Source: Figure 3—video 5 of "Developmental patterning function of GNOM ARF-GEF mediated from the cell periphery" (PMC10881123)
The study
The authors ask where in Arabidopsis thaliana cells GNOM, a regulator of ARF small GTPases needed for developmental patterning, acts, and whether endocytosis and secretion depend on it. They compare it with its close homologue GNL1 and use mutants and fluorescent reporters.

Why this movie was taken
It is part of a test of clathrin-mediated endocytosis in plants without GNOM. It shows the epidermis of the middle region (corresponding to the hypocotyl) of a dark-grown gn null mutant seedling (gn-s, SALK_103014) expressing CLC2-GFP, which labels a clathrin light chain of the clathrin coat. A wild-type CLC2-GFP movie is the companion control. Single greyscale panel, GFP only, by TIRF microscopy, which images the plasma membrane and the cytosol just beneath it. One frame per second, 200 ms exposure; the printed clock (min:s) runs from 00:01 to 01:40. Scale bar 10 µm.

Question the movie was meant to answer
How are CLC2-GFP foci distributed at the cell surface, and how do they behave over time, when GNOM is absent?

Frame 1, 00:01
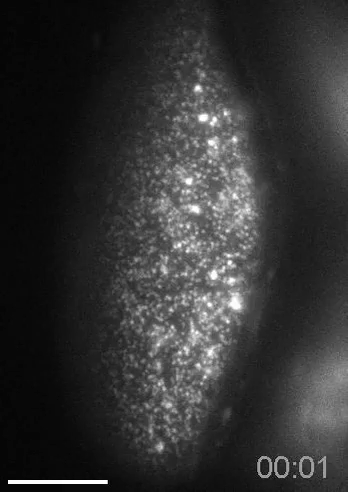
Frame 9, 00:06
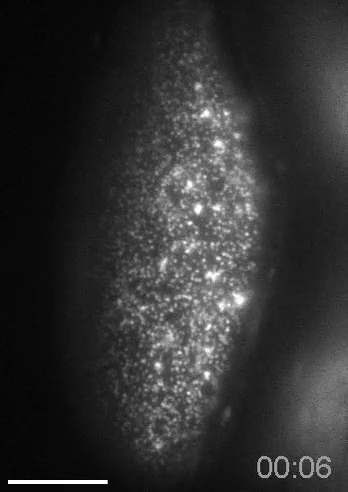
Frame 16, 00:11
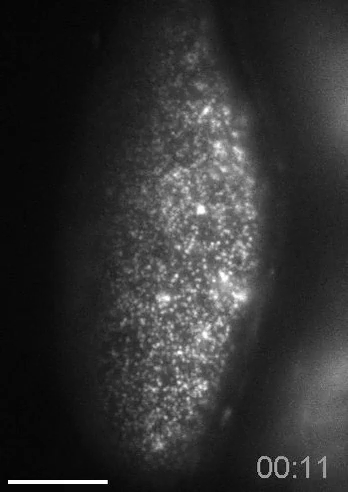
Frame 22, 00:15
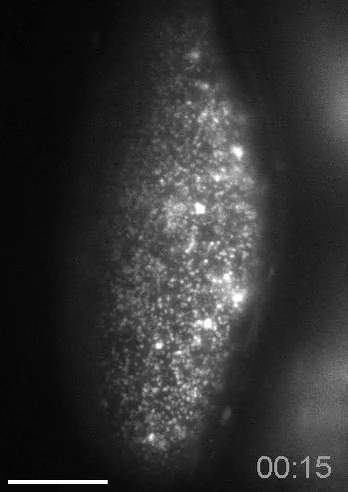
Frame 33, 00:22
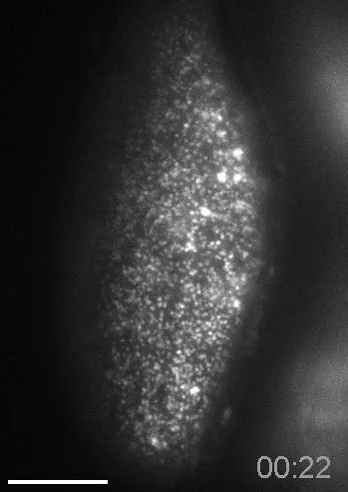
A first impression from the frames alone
Normal-looking coat density with slower pattern renewal than in the single wild-type cell. Seen: the foci stay dense throughout. Measured for the earlier summary: about 1.3 foci per µm² here against about 1.2 in the companion wild type. Beyond chance, about a quarter of sites remain occupied after 10 s here, against about a quarter after 5 s in wild type. Inference: clathrin can be placed at the membrane without GNOM, but site residence may be longer. Causes could be slower maturation or scission, fewer brief abortive visits, or repeated use of the same sites. A density comparison alone would miss such a kinetic change. With one cell each and unequal noise and focus, this is only a lead.

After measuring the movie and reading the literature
Clathrin spots linger longer without GNOM
In one plant cell lacking GNOM, clathrin spots are as dense as in one wild-type cell but change over more slowly; the source paper already plots this shift towards longer clathrin lifetimes and calls it minor.

What would decide whether GNOM itself alters clathrin residence is per-seedling lifetimes and two markers in one cell. These files offer one gn and one wild-type CLC2-GFP cell, so genotype is untested here.

The observation holds for that pair. With duplicate frames removed, density is equal at 1.26 and 1.29 foci per µm2. Beyond chance, 26% of mutant sites remain occupied after 10 s against 8% in wild type, which is at 25% by 5 s. Degrading the mutant movie to wild-type noise lowers 26% to 18-19%, so noise matters, yet the gap stays over twofold. It survives removing the defocused interval and changing detection density, and all 8 blocks of one cell lie above all 8 of the other. Synthetic spots planted in each movie return nearly their true duration. Drift, lateral motion and bright organelles do not explain it.

Several measurements limit the genotype reading. Four of five movies renew at similar rates, and wild-type CLC2 is the exception, not the mutant; the fifth movie is a root with another tag. The TPLATE gap nearly closes with noise matching, and mutant CLC2 is no slower than mutant TPLATE. The twofold gap therefore should not be taken as an effect size.

The paper already holds the finding. Figure 3C shows equal density in 10 wild-type and 16 mutant movies. Figure 3D shows CLC2 lifetimes of 146 and 150 events shifted longer in gn, and the text notes more 8-14 s events in wild type, calling this minor. Figure 3F shows TPLATE alike. Figure 3-figure supplement 1 is a root co-localisation control. Digitising the bars gives means near 17.5 and 22.0 s. Events of 15 s or more do not differ between genotypes, so the shift lies in brief events. These p values pool events across seedlings and would fail if the effective sample were under a third.

I judge fewer brief clathrin visits in gn, exaggerated by a fast wild-type example, at about 60%, and unrelated cell spread at about 30%. Slower scission is weakened, and site reuse is untested. Plant CLC2 tracks are known to mix transient and productive events (PMC7012609), which makes the brief-visit reading plausible without showing it. What remains beyond the paper is small: where in the histogram the shift sits, and that the movie pair overstates it.

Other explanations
1. Spread between cells or preparations, unrelated to genotype (focus, temperature, growth stage): about 30% as the whole explanation. For: one cell each, WT clip the outlier of five, number of seedlings behind the histogram not given. Against: the pooled histogram shifts the same way.
2. Noise or missed detections in WT: under 5% as the whole cause. It contributes part of the raw gap (26% falls to 18-19%), but matching and implants leave over twofold at 10 s.
3. Mobile trans-Golgi or endosomal clathrin adding a fast component in WT: about 20% as a contributor. Excluding bright regions keeps the gap; dim cytosolic clathrin cannot be removed.
4. Slower maturation or scission of productive events: weakened, since published events of 15 s or more have similar lifetimes and TPLATE is unchanged. Not excluded, because binning and hand-picked kymographs blur it.
5. Repeated use of the same sites: untested; one colour cannot separate reuse from residence.
6. Lateral motion: unlikely; the correlation peak stays at zero shift and hardly widens.
7. Repeated frames: excluded by removal. Video compression: not directly tested, but all four hypocotyl clips have the same format.

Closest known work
PMC10881123 (source, opened) is nearest: same marker, tissue and genotype, same equal density and same direction of CLC2 lifetime shift. It measures kymograph lifetimes where I used persistence and tracks, and calls the shift minor. Left as new: only that the published shift lies in short events and that the example movie pair overstates it.
PMC7012609 (opened, passages): root CLC2 tracks average 20 s, many transient; CLC2+TPLATE tracks about 42 s in root and 33 s in hypocotyl. Shows how fewer brief visits would lengthen an average; no gnom passage seen in what I read.
PMC5401915 (opened, passages): root CLC-GFP mean 10.4 s, AP2A1 replicates within 1.43 s. Shows dependence on method, and low spread between roots, which weighs somewhat against the cell-spread rival; no gnom passage seen.
PMC3003062 (the id I recalled for Naramoto 2010): not in the open collection, unchecked.
PMC8748900, PMC8691179: search hits, not opened.

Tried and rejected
Rejected as whole causes: noise, detection bias, defocus and detection density, drift or lateral motion, a few atypical regions or times, bright mobile organelles, repeated frames.
Went against a genotype reading: CLC-mKO in a GN-GFP root is as slow as gn CLC2; TPLATE gap nearly closes with noise matching; published TPLATE unchanged and CLC2 events of 15 s or more unchanged.
Went against my novel reading: gn CLC2 is not slower than gn TPLATE in the movies.
Not run: per-seedling statistics, second marker in the same cell, cargo uptake (no data).

